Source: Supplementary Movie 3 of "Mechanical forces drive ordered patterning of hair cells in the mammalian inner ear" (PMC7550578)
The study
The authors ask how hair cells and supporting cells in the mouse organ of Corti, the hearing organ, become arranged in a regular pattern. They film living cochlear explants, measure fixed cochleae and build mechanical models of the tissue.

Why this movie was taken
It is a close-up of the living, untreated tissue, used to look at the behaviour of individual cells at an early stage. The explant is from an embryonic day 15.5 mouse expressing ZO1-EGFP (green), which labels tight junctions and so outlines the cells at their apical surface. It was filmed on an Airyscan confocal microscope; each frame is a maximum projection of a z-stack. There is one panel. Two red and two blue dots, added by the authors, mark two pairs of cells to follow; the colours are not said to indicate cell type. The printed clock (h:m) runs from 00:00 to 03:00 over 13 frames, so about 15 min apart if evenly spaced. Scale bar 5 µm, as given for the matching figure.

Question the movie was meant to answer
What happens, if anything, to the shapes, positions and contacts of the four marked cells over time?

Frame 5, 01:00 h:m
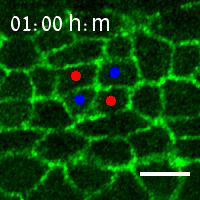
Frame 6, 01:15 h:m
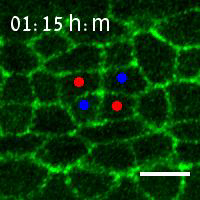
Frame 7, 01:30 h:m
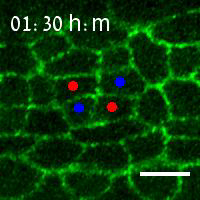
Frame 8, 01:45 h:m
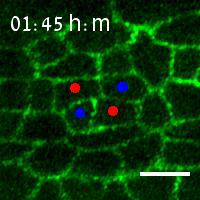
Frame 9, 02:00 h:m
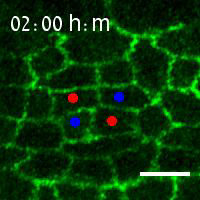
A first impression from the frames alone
One elongating cell takes part in three successive neighbour exchanges. Seen: as the blue-blue contact reaches the four-way vertex at 01:00, a contact of about 2 µm at this cell's outer end begins to shrink. It is merged at 02:00 and replaced by 02:30 with a contact between the upper blue cell and its outer neighbour. By 02:45 the upper red cell also touches the cell above upper blue. Inference: the cell may intercalate along its row, with one exchange making the next easier. The outer exchange is clear; the inner one is short and near resolution; coupling is a guess.

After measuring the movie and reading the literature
One ear cell swaps neighbours three times
In one embryonic mouse hearing organ, a single cell takes part in three lasting neighbour swaps within about 90 minutes, but tracking 85 cells of the same tissue gave no sign that one swap triggers the next.

No junction was cut, no cell type was identified and no independent explant could be analysed, so the causal half of this finding is untested; the one statistical test possible came out against it.

The movie was taken to show one textbook neighbour exchange (T1): two blue-marked cells part and two red-marked cells meet. The first reader saw the upper blue cell take part in two more, at its outer end and its inner upper corner.

All three exchanges are real, in this one cell. The clip is a crop of Supplementary Movie 1, frames 6-18, so the same cells can be followed without dots and for longer. The blue-blue contact falls from 1.4 µm to zero by 01:30. The outer contact, between two unmarked cells, stays near 2 µm for over two hours, begins to fall around 01:15, is 0.1 µm at 02:00, and is replaced from 02:15-02:30 by a contact of the upper blue cell with its outer neighbour. The inner exchange, near resolution within the clip, is secured afterwards, when the new contact grows to about 2 µm. The authors' outlines in Fig. 2d contain both extra exchanges, unmarked. "Elongating" is only partly apt: the cell rounds, lengthens, and over seven hours mainly enlarges.

Does one exchange ease the next? I tracked 85 cells of Movie 1 and called 34 exchanges, 0.057 per cell per hour, close to about 0.053 in Fig. 2f. Four cells share each exchange, so repeats are common: 20 of 85 cells have three or more in seven hours, 18.4 expected. Exchanges sharing a cell are no closer in time than shuffled ones (p=0.26), nor are those sharing two or more (p=0.67), and the result survives a stricter threshold and removal of doubtful events. Against my reading: the marked cell is the only one of 85 with three exchanges in 45 minutes, though shuffling yields at least one such cell in 73-90% of trials. The test also has only 35% power if a quarter of linkable events are coupled, the calls are imperfect, and the E17.5 control could not be segmented.

The cell does move along its row: its displacement relative to its neighbours ranks 3 of 66, with the wrong sign for simple layer shear. That supports the "intercalates along its row" half of the reading, although the cell was picked afterwards. A single displacement, or chance in a busy tissue, accounts for the series. Chained exchanges are described in simulations. What is left is a clear but ordinary example in one explant.

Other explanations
(a) One exchange eases the next (about 15%): order in time and the start of outer shrinkage as the blue-blue contact closes fit, but temporal order in one post hoc selected cell does not show cause, and the shuffle tests are negative. (b) A common driver, one displacement of the cell along its row; this is a sub-case of the best explanation, favoured by rank 3 of 66 in relative displacement, but the cell was chosen afterwards and the exchanges and the displacement are partly the same motion. Simple layer shear, with upper cells running ahead, does not fit: the upper cells lag. (c) Misread outlines, dots or projection artefact (under 5%): all three contacts persist in dot-free Movie 1, and the authors' outlines agree. (d) Flicker of a four-way vertex near resolution: fits the inner contact at main f10-11 only, not the later 1.3-2.2 µm contact.

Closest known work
PMC7550578 (source, opened): same cells, T1s named, all three exchanges in its outlines, rate reported; per-cell succession and timing correlation not discussed in the passages read. PMC10284850 (opened, passages): nearest for the idea; phase-field model where T1s induce nearby T1s ("chaining"), with mean time between a cell's successive T1s; simulation, not cochlea. PMC11398538 (opened, passages): vertex-model avalanches started by one T1; simulation. PMC8932575 and PMC6037471: abstracts only. Left as new: a per-cell count and a negative timing test in one cochlear explant, plus one clear example; no mechanism.

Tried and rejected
Overlaid dots: rejected with dot-free Movie 1. Drift: the crop shifts by up to about 10 px between frames, but contacts and relative positions are unaffected. Inner exchange as resolution noise: rejected by its later growth. Simple layer shear: wrong sign. Clustering by cell, by time, or among exchanges sharing two or more cells: not found; the test detects strong but not weak coupling. E17.5 control: segmentation failed, not used. Ten automatic T1 calls reviewed by eye: most look real, a few (e.g. ev1, ev5) are doubtful; dropping those two changes nothing.

